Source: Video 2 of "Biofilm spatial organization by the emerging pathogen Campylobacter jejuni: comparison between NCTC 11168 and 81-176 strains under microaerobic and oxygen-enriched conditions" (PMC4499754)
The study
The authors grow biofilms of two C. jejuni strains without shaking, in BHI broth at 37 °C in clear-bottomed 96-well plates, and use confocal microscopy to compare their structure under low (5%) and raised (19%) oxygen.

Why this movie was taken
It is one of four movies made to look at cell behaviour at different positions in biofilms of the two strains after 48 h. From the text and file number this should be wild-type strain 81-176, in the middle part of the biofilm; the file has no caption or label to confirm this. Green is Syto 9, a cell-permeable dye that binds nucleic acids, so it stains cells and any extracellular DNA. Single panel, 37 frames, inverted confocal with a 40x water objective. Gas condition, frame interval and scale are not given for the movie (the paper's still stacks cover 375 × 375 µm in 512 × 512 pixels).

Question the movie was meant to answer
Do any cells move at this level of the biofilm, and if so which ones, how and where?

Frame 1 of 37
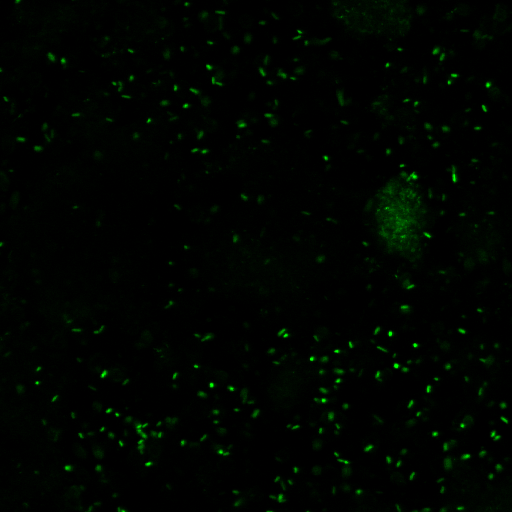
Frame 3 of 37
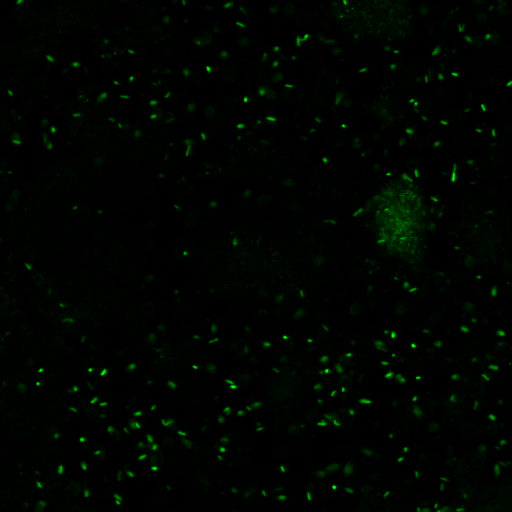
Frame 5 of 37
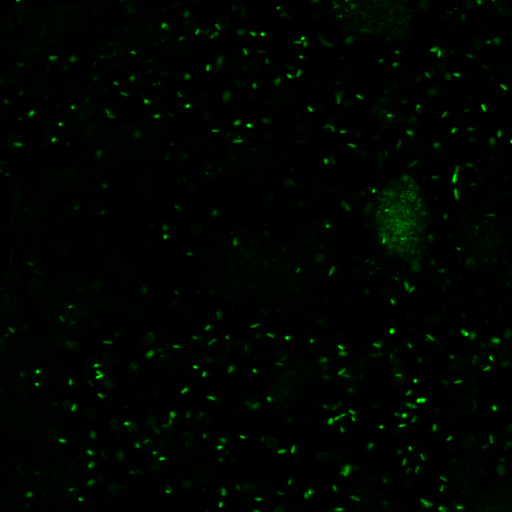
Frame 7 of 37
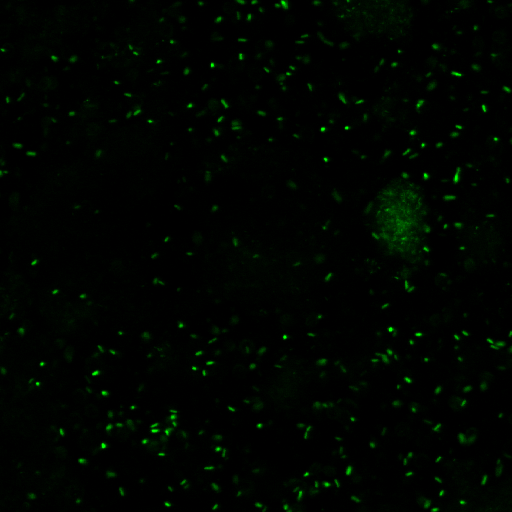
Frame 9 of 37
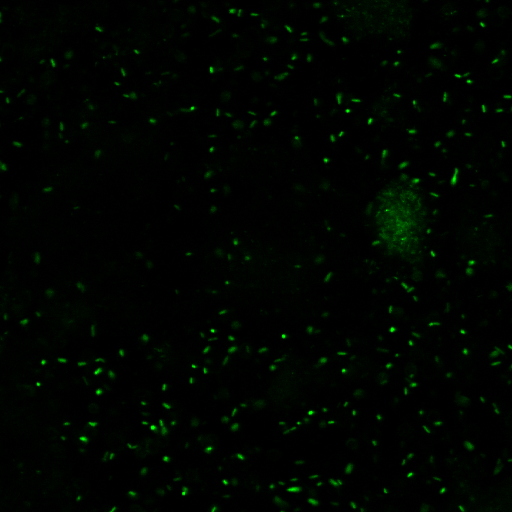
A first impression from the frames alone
A roughly threefold density contrast persists although the cells around it keep relocating. Seen: the sparse zone stays sparse with similar margins from first to last frame, while most rods in the rich zones change place at every step. Visitors enter (around frames 9-12 and 33-35) but do not fill it. Earlier measurement: its density is about a third of the rich zones', yet its cells are matched more often a step later (48% against 42% and 30%). Established knowledge: free random movers tend to even out gaps unless movement, access or attraction varies in space, and swimmers that slow locally usually accumulate there. Sparse plus slow is the reverse. Inference: a partly excluding matrix, taxis away from the zone, or a void or surface crossing a tilted focal plane could hold the contrast. Shading by material between objective and plane could also lower the count. If the frame interval is short, the zone may simply not have had time to fill.

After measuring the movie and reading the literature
Sparse biofilm zone is real, but partly filling
In one movie, a patch of a Campylobacter biofilm shows fewer roaming cells than its surroundings in all 37 frames, but the gap more than halves during the movie and the cells there look dimmer, so no barrier is shown and the cause stays untested.

What could not be tested comes first. No z-stack, frame interval, beads or non-motile mutant is available, and more than half of moving cells outside the band cannot be linked between frames, so flux across the margins and the cause of the sparse zone remain untested. Everything below is one zone in one movie.

The zone is real. It holds fewer non-static cells than both neighbours in 37 of 37 frames, never less than a 2.2-fold difference from their mean. Averaged over the movie it has 3.3 spots per 10,000 pixels against 9.8 and 12.0. Cells inside also move less: 36-38% have a match within 4 px a frame later against 24-30% outside at equal brightness, though only 27 bright cells were available inside. Static cells make up 29% of spots inside and 12-18% outside.

The claim that it does not fill is not supported. The rich-to-sparse ratio falls from about 6 to 2.3, surviving drift correction and removal of the first 12 frames. Spots in tiles around the zone rise from 221 to 298 between the first and last 12 frames, while 12 other sparse tiles fall from 289 to 246. Whether bright cells join in cannot be said: 11 against 16 spots.

'Threefold' also depends on brightness. Rods in the zone are dimmer at unchanged apparent size, so contrast is about 2.4-fold for faint spots and 8- to 13-fold for bright ones. Uniform dimming of 0.5-0.7 still leaves 2.4- to 3-fold, so it exaggerates the deficit without creating it. Patchy shading or a tilted plane is not excluded.

Slow mixing could explain a gap that closes only partly, but cells tracked inside seem too slow for the observed closing, so unlinked faster cells or movement in depth must add to it. Conversely, if frames are a second or more apart, swimmers at published 81-176 speeds should have closed it sooner. Stained haze is not the barrier: clear parts of the zone are as empty as hazy parts. Across the field haze does go with fewer movers, but weakly, and Video 3 shows the opposite.

One of three other movies partly repeats it: Video 1's patch is mostly dimming. Video 3 has none, and Video 4 shows rods in dark pockets.

The source paper already describes voids, channels and mixed motility in this strain, but not this zone; density-dependent swimming in biofilms is known in other species. I judge this ordinary patchiness with optical exaggeration at about 60%.

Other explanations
1. Partly excluding matrix, about 20%. FOR: hazier tiles hold fewer movers across the field (rho -0.21 to -0.30), Video 1 -0.30, Video 4 -0.61; slower cells and larger static share inside. AGAINST: inside the zone the clear third holds 2.9 and the hazy third 3.7 per 10^4 px, while equally clear pixels outside hold 11.2, so stained haze does not mark exclusion; Video 3 has the opposite sign (+0.24); the main movie's haziest decile has no deficit (0.99 of median); the zone gains cells. An unstained matrix is untested.
2. Mainly optical (shading or tilted plane), about 15%. FOR: dimmer cells; Video 1's patch; contrast grows with threshold. AGAINST: residual 2.4-3.0x under uniform dimming; brightest 2% of sharp rods reach 187 inside against 197 and 216. Non-uniform shade and tilt are untested.
3. z-drift as the cause of the apparent filling. FOR: a 3-4 px y-drift exists; aggregate sharpness wanders (7.4 to 5.3). AGAINST: aggregate mean steady (14.5-15.6), rod brightness in the zone steady (median 42.7, 41.1, 42.3), and other sparse tiles do not gain. Not excluded.
4. Taxis or flow, under 5%: untested, no directional measurement possible.

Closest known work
PMC4499754 (source, opened in passages) is nearest: same movie, voids and mixed motility; left over is only the measured, shrinking density contrast and slower residents in one zone. PMC9273218 (opened in passages): bacilli swimming in S. aureus biofilm change speed and direction with local biofilm density; differs in species, two dyes, tracked swimmers. PMC4148357 (opened in passages): extracellular DNA in fixed 81-176 biofilms; no motility mapping. PMC10790790 (opened in passages): 81-176 speeds, 15.9 um/s mean at 1 cP; no biofilm. PMC4498105: abstract only.

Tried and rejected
Stained haze as the marker of exclusion in the zone: rejected. Uniform shading alone: rejected. In-plane drift as the cause of narrowing: rejected. Slow matching as a brightness effect: rejected for dim and medium cells; n=27 for bright. 'Bright cells are kept out': withdrawn, 11 against 16 spots. Edge widths as a depth gauge: inconclusive (local fits 4-113 px). Single specks as an independent drift check: uninformative, passing cells disturbed them. Margin flux counts: not possible, over half of movers in the rich zones cannot be linked.

